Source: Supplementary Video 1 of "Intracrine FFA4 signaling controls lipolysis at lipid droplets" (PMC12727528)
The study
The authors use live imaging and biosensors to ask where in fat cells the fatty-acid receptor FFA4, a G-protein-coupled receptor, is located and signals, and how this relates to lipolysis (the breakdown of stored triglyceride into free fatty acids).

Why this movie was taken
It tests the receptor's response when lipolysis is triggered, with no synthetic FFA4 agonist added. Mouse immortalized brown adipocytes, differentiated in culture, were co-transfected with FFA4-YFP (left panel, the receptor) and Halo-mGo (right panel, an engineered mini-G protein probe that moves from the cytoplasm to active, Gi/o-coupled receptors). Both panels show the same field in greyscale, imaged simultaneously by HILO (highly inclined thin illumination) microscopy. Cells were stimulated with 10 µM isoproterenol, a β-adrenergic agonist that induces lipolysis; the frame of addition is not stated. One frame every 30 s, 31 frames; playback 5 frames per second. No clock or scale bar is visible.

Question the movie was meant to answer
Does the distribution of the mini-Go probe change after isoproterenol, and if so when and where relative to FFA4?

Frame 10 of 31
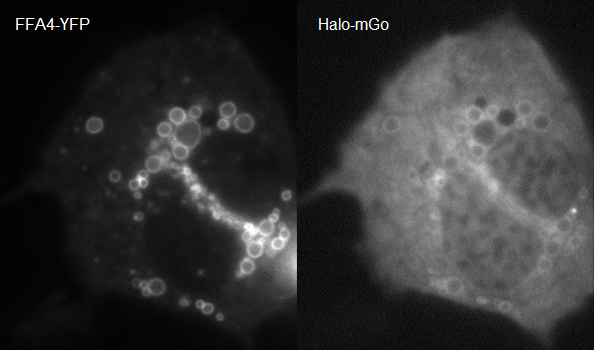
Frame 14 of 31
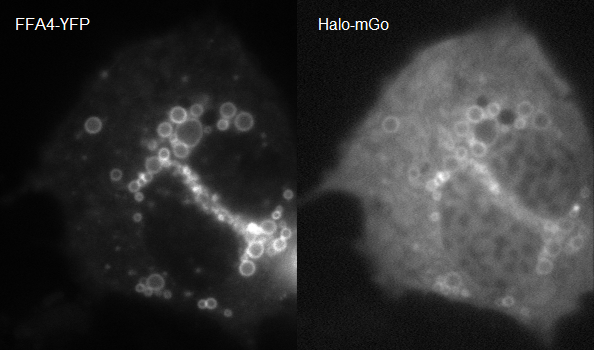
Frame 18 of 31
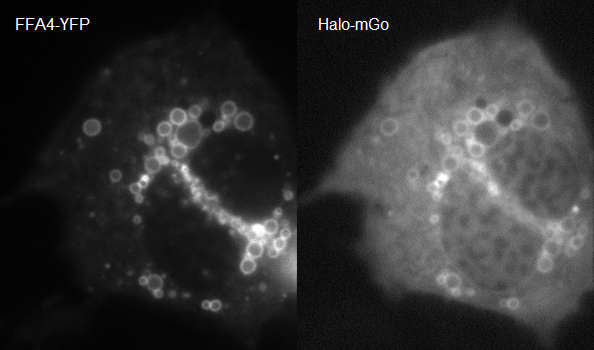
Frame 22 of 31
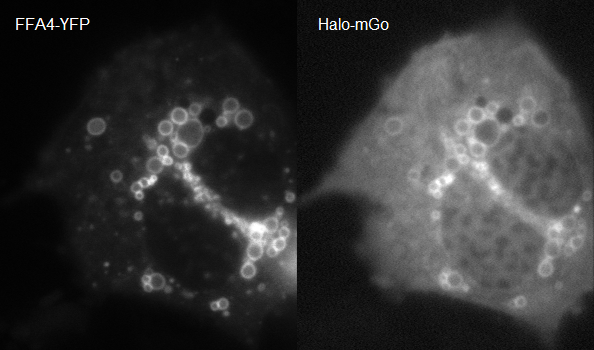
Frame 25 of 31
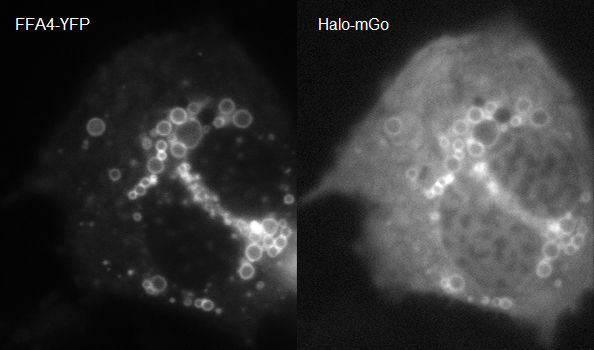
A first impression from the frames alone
FFA4 already on intracellular, droplet-wrapping membrane recruits mini-Go, with no distinct recruitment at the cell edge. Seen: Halo-mGo begins as diffuse cytosolic probe excluded from the larger bodies. From about frames 7-8 it forms rims on FFA4-coated bodies, and it stays to frame 31. FFA4 is already on those rims in frame 1, and the cell edge gains no clear line of probe. Known: mini-G proteins bind active receptors, isoproterenol drives lipolysis, and a seven-span receptor needs a bilayer, so it should not sit in a droplet monolayer. Inference: receptor on ER-like or other bilayer wrapped round droplets is activated by fatty acid released beside it, giving a very short intracellular feedback loop. The membrane's identity, the fatty acids and the time of drug addition are not shown.

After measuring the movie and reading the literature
Fat-droplet receptors switch on inside the cell
In one fat cell given a fat-burning signal, a probe for active receptors gathered on all nine measured droplet-like bodies already ringed by the fatty-acid receptor and not at the cell edge, which is the result the paper made this movie to show.

The reader saw correctly, and what was seen is the published result. First the limits: this is one movie of one cell, without vehicle, FFA4-free or lipase-blocked footage, so cause and ligand are untested in the pixels.

FFA4-YFP rings droplet-like bodies from frame 1. The mini-Go probe then builds up on 9 of 9 ringed bodies I followed, starting at frames 8-12 and lasting to the end, while 60 phantom rings in FFA4-poor cytoplasm do not change. Over the whole field, probe-receptor coupling rises from about 0.23 to 0.57. It is not zero beforehand: two bodies already have modest probe rims, and frame 3 shows an unexplained blip.

No edge sector of the 6 measurable gains probe; one is flat and five decline. A rim of 20 grey levels would have shown. Yet FFA4 forms no sharp line at this cell's edge, so the movie tests the surface receptor weakly. The paper fills that gap with cells rich in surface FFA4, which answered TUG-891 at the surface but not lipolysis stimuli.

My first pass took two FFA4-negative dark bodies as a clean internal control. On recheck neither exceeds its surroundings, but one of the two rises on a second measure. They are only suggestive.

The explanation, local activation of FFA4 on pre-existing droplet-wrapping membrane, I hold at about 0.88, mainly on the paper's tests. ATGL inhibition virtually abolishes recruitment but spares the synthetic agonist; SR-3420 reproduces it; BSA does not significantly reduce the isoproterenol response. Dyngo-4a does not prevent it. FFA4 overlaps an ER marker more than PLIN1, and the authors make the same argument that a droplet monolayer is unlikely to hold a GPCR. FFA4 curbs cAMP at droplets and ER, and tethered mini-G at these sites raises lipolysis, although the ER effect was not significant with forskolin. ER identity and a local fatty-acid source remain inferences, and the lipase tests were not imaged on rims.

The text cites this video for this claim; by eye Fig. 5a shows this cell, and the closing cartoon is the reader's feedback loop. A review I opened already lists FFA4 as a Gi-coupled antilipolytic receptor. One caution: frames are stated as 30 s apart, yet the last frame resembles the panel labelled 30 min rather than 15. That touches kinetics, not location. The finding is real, and already reported by its source.

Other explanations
1. Endocytosed surface FFA4 brings the signal: about 0.03. For: counted FFA4 puncta go from 18 to 43 (confounded by histogram matching). Against: rings FFA4-positive from f1; persists with Dyngo-4a.
2. Another Gi/o receptor or nonspecific coating of droplets by the probe: about 0.05. For: no FFA4-free cell shown; 1 of 2 FFA4-negative bodies rises on one of two measures. Against: neither exceeds its surroundings; in the paper BRET is measured directly between FFA4-Nluc and mini-G and is reduced by AH7614.
3. Optical artefact (thickness, focus, crowding, bleed-through): about 0.01. For: f3 transient, strip already bright at f1. Against: phantom rings do not change (max 3.1), sustained gains on 9 of 9 bodies.
4. Fatty acid leaves the cell and returns: about 0.03. Against: medium fatty acids indistinguishable from blank without BSA, and BSA does not significantly reduce the isoproterenol response. The edge result here discriminates weakly; Fig. 5d covers cells rich in surface FFA4.

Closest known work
PMC12727528 (opened; source): same cell, result and interpretation; nothing of the main claim is left as new. PMC8907745 (opened, passages): nearest independent paper opened; this review lists GPR120/FFA4 among Gi-coupled receptors whose ligands inhibit lipolysis as autocrine/paracrine regulators; it has the feedback, but the passages read contain no droplet-associated receptor. Abstract only, not opened: PMC9953751 (GPCRs in lipolysis, review), PMC10391665 (HILPDA-mediated fatty-acid feedback), PMC9406404 (CB1 on adipocyte mitochondria). The source cites its team's earlier FFA4 feedback study (ref. 11), which my searches did not return. No independent report of droplet-associated GPCR activation was found. Left as new: only the FFA4-negative-body detail, with mixed measurements.

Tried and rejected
FFA4 rim intensity over time: unusable, panel histogram-matched. Progressive probe recruitment to small FFA4 puncta: contrast 2.1-2.9 (f1-7), 3.3-4.3 (f10-25), 2.8-3.0 (f28-31), above random throughout but no sustained gain. f3 as early onset: isolated, back to baseline at f4. FFA4-negative bodies as a clean control: downgraded to suggestive after the two measures disagreed for one of two. Onset in minutes: dropped, addition unmarked and labels seem to conflict. MOESM2 search: no match.

